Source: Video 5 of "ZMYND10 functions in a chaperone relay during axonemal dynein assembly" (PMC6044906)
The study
The authors use CRISPR genome editing, targeting exon 6, to make mice mutant for Zmynd10, a gene previously linked genetically to the human motile cilia disease primary ciliary dyskinesia. They examine several tissues with motile cilia or flagella, including airway, brain ependyma, oviduct and testis, to find out what the ZMYND10 protein does.

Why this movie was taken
It is part of the basic description of the mutant animals. It shows mature spermatozoa taken from the epididymis of a 5-month-old Zmynd10 CRISPR founder mutant male and placed in methylcellulose, a viscous medium used to slow them down. It is high-speed video microscopy in greyscale, a single panel, with no fluorescent marker. A companion movie films sperm from a wild-type littermate of the same age. The file has 302 frames of 256 by 160 pixels; frame rate, total duration and scale are not stated, and no clock or scale bar is visible in the frames supplied.

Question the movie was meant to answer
Do the flagella of Zmynd10 mutant sperm move, and if so, how many move, with what pattern, and do the cells change position?

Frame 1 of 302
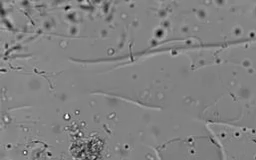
Mature mouse sperm lie here in viscous methylcellulose. Each sperm normally carries a hooked head and one long flagellum, with a mitochondria-packed midpiece leading into a principal piece stiffened by outer dense fibres and a fibrous sheath. Inside runs the 9+2 axoneme, where outer and inner dynein arms, powered by ATP, slide neighbouring microtubule doublets. Tethers between doublets and at the base turn that sliding into bends that travel tailward and push the cell forward.

From human and fly work, ZMYND10 is known as a cytoplasmic factor needed to load dynein arms into axonemes. Without it, these tails could be built yet lack their motors; human sperm with such assembly defects also have somewhat shorter flagella (PMC7909641). The male is a CRISPR founder, so his germline may be mosaic and some sperm could retain function.

In this frame several sperm show as short dark rods, each a head and midpiece with a dark point at either end, followed by a thin tail that is often too faint to trace. One in the upper middle crosses a long strand and is kinked where its midpiece meets the tail; one further left is sharply bent near its front. These rods match wild-type sperm in the companion movie in size and build. The long smooth lines, up to about ten rod-lengths, are too long and broad to be flagella and are probably strands or surface marks. Round particles and a granular clump, probably cellular debris, lie among the cells. A straight tail may be paralysed or simply caught mid-beat, so one frame cannot show motility.

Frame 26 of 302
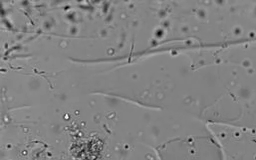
One sperm has a working motor. The short, dark cell crossing the long strand in the upper middle flexes near its upper end, straightens by frame 13, kinks again around frame 18 and finishes straight, tilted the opposite way. Its faint tail extends upward, so the darker part is probably head plus midpiece, with the heavier lower end as the head. Neighbours hold position and shape, so drift cannot explain this; dynein-driven sliding probably does. The cell swings almost in place without clear forward progress, and the bends stay small beside the strong midpiece curves of wild-type sperm in the companion movie.

Other candidate sperm, including those with thin, curved tails at lower right, show no bending, as expected if their axonemes lack dynein arms, though dead or stuck cells would look the same. The mover may come from a mosaic germline or retain some dynein.

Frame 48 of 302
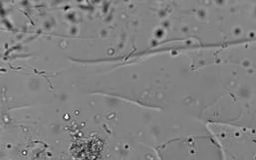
The same single sperm keeps beating, so its earlier bending was not a one-off twitch. Its flagellum kinks where the darker part meets the faint tail by frame 33, largely straightens by 37, then bends again through 41–48. The far tail repeatedly folds back toward the same side, suggesting a biased beat, perhaps from uneven dynein activity around the axoneme or from resistance by the viscous medium. The kinks and the changes in head thickness recur roughly every seven or eight frames, so this is a rhythm; without a frame rate it cannot be turned into a beat frequency.

This force mainly turns the cell: its body leans progressively further over while the lower end, probably the head, shifts only slightly. The head end also alternates between thick and thin, which could mean the flattened head is rolling, or moving through focus. It may be tethered near the strand it crosses.

Neighbouring candidate sperm keep their shapes and positions, so this remains one active cell among apparently immotile ones. Residual motor function in a mosaic male remains plausible but unproven.

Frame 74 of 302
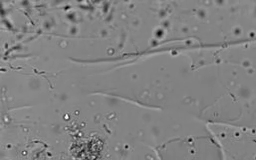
The beating sperm turns its force into rotation rather than travel. Its head and midpiece swing from a steep tilt at frame 48 to nearly parallel with the strand by frame 74, turning the same way as before. The turn is uneven: much of it comes by frame 52, then the body rocks back and forth through frames 57–70 before swinging further. This fits an oscillating beat with a net bias.

Whenever the faint tail can be made out clearly, it angles back toward the same side, most obviously at frames 52 and 74. In a viscous medium, where inertia is negligible, such a one-sided bend would steer a cell in circles. Attachment near the head could also limit its advance, and the head end shifts only slightly. That end looks hooked at frame 74, supporting its identification as the head.

Other recognizable sperm keep their shapes and positions, so motor activity still appears confined to this one cell. Its preserved beat does not tell us whether its dynein arms are normal, reduced or unevenly assembled.

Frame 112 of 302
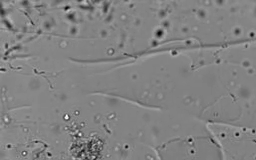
The active sperm keeps turning and keeps rocking as it turns, though the net turn slows. Its head and midpiece swing past parallel with the strand, so that the tail-side end now lies lower than the head. Most of this net turn, some twenty degrees, is complete by about frame 93, and little is added by 112. On top of it the body tilts and tilts back by ten to fifteen degrees about every seven frames, so the motor is still cycling. The head end rises about as much as the tail-side end drops, so the cell pivots near its middle and gives no sign of being held by the head.

Where the faint tail can be seen, it still folds sharply back toward the same side from the end of the midpiece. Sliding that never reverses fully could hold such a bend, as could a tail caught by the strand or the thick medium while the midpiece goes on beating.

The other recognizable sperm remain still, so one cell rotates in place and none visibly advances.

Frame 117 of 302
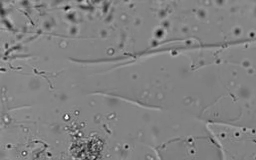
The active sperm is still beating, and its head and midpiece rock through an out-and-back swing. They tilt further in the direction of the earlier turn through frames 113–115, pause at 116, then swing back within a single frame to about the angle they had at 112. The net rotation is therefore close to zero. The front part also bends near the head at 117, so the cell is flexing and not just being turned passively. Dynein-driven sliding, building in one direction and then rapidly reversing, probably produces this asymmetric stroke, although the tail is too faint to follow its bend.

The head end makes most of the excursion while the midpiece–tail end on the strand barely shifts, so the tail or junction may be held there during this stroke.

The other recognizable sperm stay still, and the active one gains no ground.

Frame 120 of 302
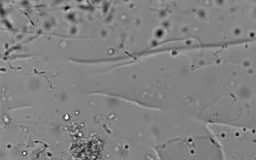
The active sperm begins another swing, so the fast reversal at 117 was part of repeated beating. Its front part stays shallow and slightly bent through frame 118, starts tilting back at 119, and by 120 is straight and clearly steeper, with most of the turn in that last step. This slow-then-fast timing fits dynein sliding that builds against elastic and viscous resistance and then switches sides. The tail beyond the midpiece is too faint to show whether a bend travels along it.

The two ends of the dark body now move in opposite directions by similar small amounts, so it pivots near its middle. That weakens my last note's suggestion of a hold at the tail or junction: a front end counter-rotating against its own tail bend would look the same, although contact with the strand could still contribute.

The cell gains no ground, and the other recognizable sperm stay still.

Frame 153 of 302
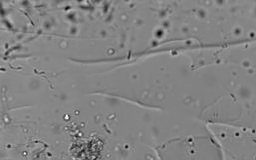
The active sperm resumes its turn through several more strokes. Its front part rocks back to a shallow, bent posture by frame 125, swings over, rocks back again by about 132, and in all turns about a quarter circle by 153, quickly until 137 and more slowly past upright. This continues the earlier direction, so the slowing I noted by frame 112 was temporary. Alternating dynein-driven strokes with a net bias probably ratchet the cell around, and it still pivots near its middle with almost no forward progress.

After 137 the beat shows mainly as a change in apparent length: the dark body is short and thick near 140, 146 and 152 and longer between, about every six frames. The midpiece is probably curving toward and away from the viewer, or the cell is pitching out of the focal plane, so the beat is likely three-dimensional. The head, followed through the turn, is now the upper end. A very faint line above it from 142 onward is probably the tail, folded back past the head.

The other recognizable sperm stay still.

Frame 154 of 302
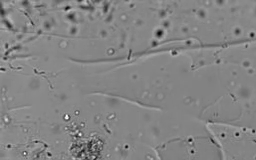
The active sperm is still moving in three dimensions, extending within this single frame after the short phase of its cycle. Its dark head and midpiece lengthen by about 15 per cent and look slimmer, mostly because the upper end reaches further out, while the lower end shifts only slightly. The midpiece contains the axoneme and can bend, as it does strongly in wild-type sperm of the companion movie, so it may be straightening after curving toward or away from the viewer. The whole front of the cell pitching back into the focal plane would look the same; rolling about the long axis alone would change width more than length. The sideways tilt changes by only a few degrees.

Dynein-driven bending outside the viewing plane probably underlies either motion, but the tail is too faint to follow. The cell gains no ground, and the other recognizable sperm stay still.

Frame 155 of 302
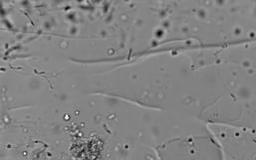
The active sperm completes its extension in this single frame. It keeps the same sideways tilt and position across the strand, without a new sideways stroke, while its dark head and midpiece lengthen a little more. The change is small, but it continues the recovery that followed the short posture at 151–153, so it fits the stretched-out phase of the repeating out-of-plane motion. The lack of a sideways swing therefore does not mean that dynein has stopped. The tail is too faint here to show whether a bend is building.

The sharply kinked candidate sperm to its left keeps every angle of its dark segments and trailing portion. The faint line beside it varies slightly in visibility but does not travel or bend, so this is no evidence of beating. It remains apparently immotile, as do the other recognizable sperm, although a single interval cannot separate missing dynein arms from a dead or stuck cell.

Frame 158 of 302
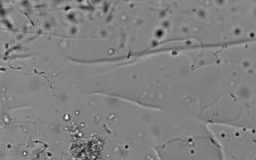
The active sperm shortens in projection again, so the quiet spell I described at 155 was the extended phase of its beat and not an arrest. Its head and midpiece stay long and slim through frame 156, then by 157 appear about a third shorter, thicker and leaning several degrees further, and they hold that posture at 158. The upper end accounts for most of the shortening while the lower end hardly moves. A midpiece curving toward or away from the viewer would do this, as would pitching of the whole front, perhaps with some roll. The short posture returns about six frames after the last one at 151–153, so this is rhythmic beating, probably driven by dynein in a tail still too faint to trace. The motion pauses briefly at the long and short extremes and is fast between them.

The cell gains no ground, and the other recognizable sperm stay still.

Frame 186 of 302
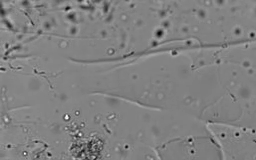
The active sperm keeps turning in place, now sweeping from near upright to a shallow angle close to the strand, in the same direction as before. Both ends swing oppositely about an almost fixed middle, so there is still no clear forward travel. It leans over by 172, partly rights itself by 181, then drops flatter by 186, bending at 172–177 and 186 but straight at 181. Both its tilt and its apparent length cycle about every six frames, so these reversals are successive strokes. Such a regular rhythm argues against thermal jostling and fits a dynein-driven flagellum with a net bias, although the tail itself can hardly be traced here.

At 163, 177 and 186 two dark lobes are joined by a narrow waist. Wild-type sperm in the companion movie show the same two dark points, the head and the end of the midpiece, at the same spacing. The head, which passed the top of its circle earlier, is now the leading upper end.

The other candidate sperm stay still.

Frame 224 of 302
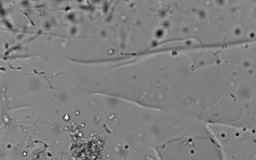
The active sperm keeps rocking and creeps further around in the same direction, ending nearly level. Its tilt swings back and forth by some twenty degrees about every six or seven frames, while the net turn over the whole interval is of similar size. It bends at 211 with the head raised, then is straight and almost flat by 218 and again at 224. Strokes this regular mean internally generated force, probably dynein-driven sliding, though no travelling wave can be followed along the tail. The visible length grows by about a quarter, probably because the front of the cell comes to lie in the focal plane. The midpoint shifts only slightly, so the beating still produces no real travel.

Seen nearly full length, the cell has one heavier end, a thin shaft and a smaller knob: a head, a midpiece and the junction with the tail, as in wild-type sperm.

The other candidate sperm still show no bending or displacement, consistent with missing dynein arms but not proof of it.

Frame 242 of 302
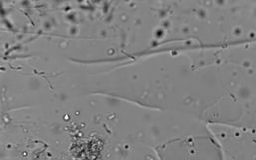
The active sperm goes on beating out of its level posture, and each stroke leaves it a little more tilted. Its head end dips by 227, is nearly level again at 230–231, drops through 234–235, lifts partway at 237–238 and dips once more at 240. The swings of ten to twenty degrees recur about every six to seven frames, which random thermal jostling would not produce. The body bends at 227 and slightly at 239 but is straight at 233, 236 and 242, so the midpiece is flexing within the stroke. The head swings further than the knobbed midpiece–tail junction, yet the cell gains no real ground, and the tail beyond the junction is too faint to show a wave.

The other candidate sperm show no bending or displacement. That fits axonemes without motors, although dead or stuck cells would look the same.

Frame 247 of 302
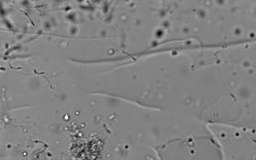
The active sperm makes one beat, rocking out and back and ending close to its starting tilt, so this interval produces no net turn. Its head end rises between frames 243 and 244 until the body is nearly level, stays there through 245, begins to sink at 246 and drops sharply by 247. The knobbed midpiece–tail junction stays almost in place, so the pivot now lies near that end, perhaps because the tail beyond it is held by the medium or by contact.

At 247 the midpiece bends partway along its length, though it was straight at 242, so the front of the flagellum is flexing actively or yielding to drag. The stroke takes about as long as earlier ones, which fits the same dynein-driven rhythm. In a viscous medium, a swing that simply retraces itself gives no propulsion, so a beat like this can run without moving the cell.

The other candidate sperm stay still.

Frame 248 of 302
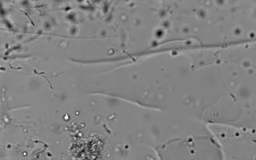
The active sperm finishes the swing it began by 247, and little else changes. Its head end settles slightly lower, the midpiece–tail junction stays almost fixed, and the bend I noted partway along the midpiece largely straightens, leaving a tilt only a few degrees steeper. The shift is the end of one stroke and not a new one. The midpiece is stiffened by outer dense fibres and its mitochondrial sheath, so elastic recoil could straighten it once dynein force falls; the straightening alone does not show which.

No other candidate sperm bends or changes position. That fits axonemes lacking dynein arms, but one frame interval adds little to the case.

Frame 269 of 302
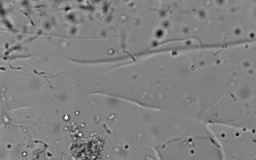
The active sperm rocks steadily about one end while its net turn almost stops. Its head end is highest near frames 253, 260 and 267 and lowest near 256 and 263, a cycle of about seven frames with swings of fifteen to twenty degrees. Each extreme lies slightly further around than the last, so the slow turn continues in the same direction. The midpiece–tail junction hardly moves, which strengthens the idea that the tail beyond it is held by contact or by the medium. Regular strokes like these need a motor and are not what thermal jostling of a pinned rod would give; dynein-driven sliding confined mainly to the front of the flagellum is the likeliest cause.

From about 263 a thin tail can be seen leaving the junction at a sharp angle to the midpiece. It is separate from a blurred streak nearby that stays fixed while the cell rocks.

No other candidate sperm bends or changes position, as expected without dynein arms.

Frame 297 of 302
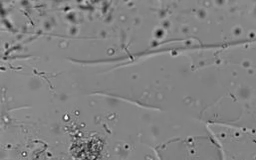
The active sperm keeps beating about its midpiece–tail junction, with some larger swings than in the last interval. Its head end is lowest near frames 271, 277, 287 and 294 and highest near 275, 284 and 291, so the rhythm stays at roughly seven to eight frames but is less even. The low extreme moves further around each time, so the slow turn still continues. The midpiece bends at the raised positions and again at 292 but is nearly straight at 288 and 297, so a flexible midpiece is working around a fairly fixed end, without travel.

The thin tail stays visible beyond the junction, sharply angled to the midpiece. It keeps much the same direction while the front swings, and no wave travels along it. This looks like a kinked flagellum whose front is still driven, probably by residual dynein, while the far tail is stiff, unpowered or held.

The other candidate sperm remain unbent and in place, as expected of axonemes lacking dynein arms.

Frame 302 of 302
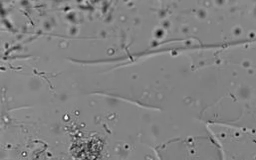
The active sperm makes one last small stroke and gains no ground. Its head end steepens abruptly by frame 298, holds there through 300, then returns partway by 301-302, while the midpiece–tail junction stays nearly in place. The thin tail beyond it keeps roughly the same sharp angle and carries no visible bend. Since the first frame the head and midpiece have turned through almost a full circle, about 340 degrees in one direction, while their midpoint has shifted only about a tenth of their length. A flagellum powered only in its front part, by residual dynein, would work this way.

The other candidate sperm end the movie with their shapes and places unchanged. I find no clear propagating flagellar wave and no cell that travels. That is what axonemes lacking dynein arms should look like, but stillness alone cannot exclude dead or stuck cells. In the wild-type companion movie most sperm bend deeply and swim along winding tracks, so methylcellulose itself does not stop them. Viability tests and staining or electron microscopy of the arms would separate the remaining explanations.

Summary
In a working sperm tail, ATP-powered dynein arms slide microtubule doublets, and tethers turn that sliding into bends that travel tailward and drive the cell forward. From human and fly work, ZMYND10 is needed to load those arms, so mutant tails could be built without motors; men with ZMYND10 mutations have dysmotile sperm with outer arms largely missing (PMC7909641). Here the recognizable sperm are short dark rods, head plus midpiece, with faint tails, matching wild-type sperm in the companion movie. All but one keep their shapes and places from frame 1 to 302. The long smooth lines are too long and broad to be flagella.

One sperm beats. Its head and midpiece rock by about ten to twenty-five degrees, or shorten and lengthen as they bend out of the focal plane (139–158), roughly every six to eight frames throughout. The strokes are biased, so the front turns almost a full circle, about 340 degrees, in one direction; the turn slows after about 225, as rocking comes to centre on the midpiece–tail junction. The thin tail, where visible, stays sharply kinked and carries no clear wave. Residual dynein acting mainly in the front of the flagellum is the likeliest driver, but no marker reports it.

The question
One flagellum moves, among roughly ten recognizable sperm; the count is rough because many cells are out of focus. Its pattern is a small, rhythmic, stiff-looking rocking with a one-sided kink, and not a tailward wave (1, 44, 117, 224, 297). It turns on the spot, its midpoint shifting only about a tenth of the head-plus-midpiece length, and no cell travels (compare 1, 155 and 302). Wild-type sperm in the same kind of medium mostly bend deeply and swim along winding tracks, so the medium alone does not explain the stillness. Beat frequency in time is out of reach without a frame rate. The stillness fits axonemes lacking dynein arms, but dead or stuck cells remain possible.

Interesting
First, one sperm beats among still neighbours. It could carry a functional allele from a mosaic founder, or retain some arms; in one ZMYND10-mutant man some doublets still had outer arms (PMC7909641). I favour neither. Staining for inner and outer arm proteins, sperm genotyping and ATP depletion would test them. A few wild-type cells also pivot in place, so its failure to travel could partly be attachment.

Second, the active sperm folds at the end of its midpiece, and its far tail points roughly the same way while the front circles. The far tail may be stuck, unpowered, or joined by a weak midpiece–principal piece junction. Confidence is low. Septin staining of the annulus, electron microscopy and counts of kinked tails in wild type could test this.

Third, a granular clump and many round particles lie among few clear heads. They might reflect degenerating germ cells, shed cytoplasm or preparation debris; I favour none. Blinded epididymal counts, viability dyes and testis histology beside littermates would separate these.

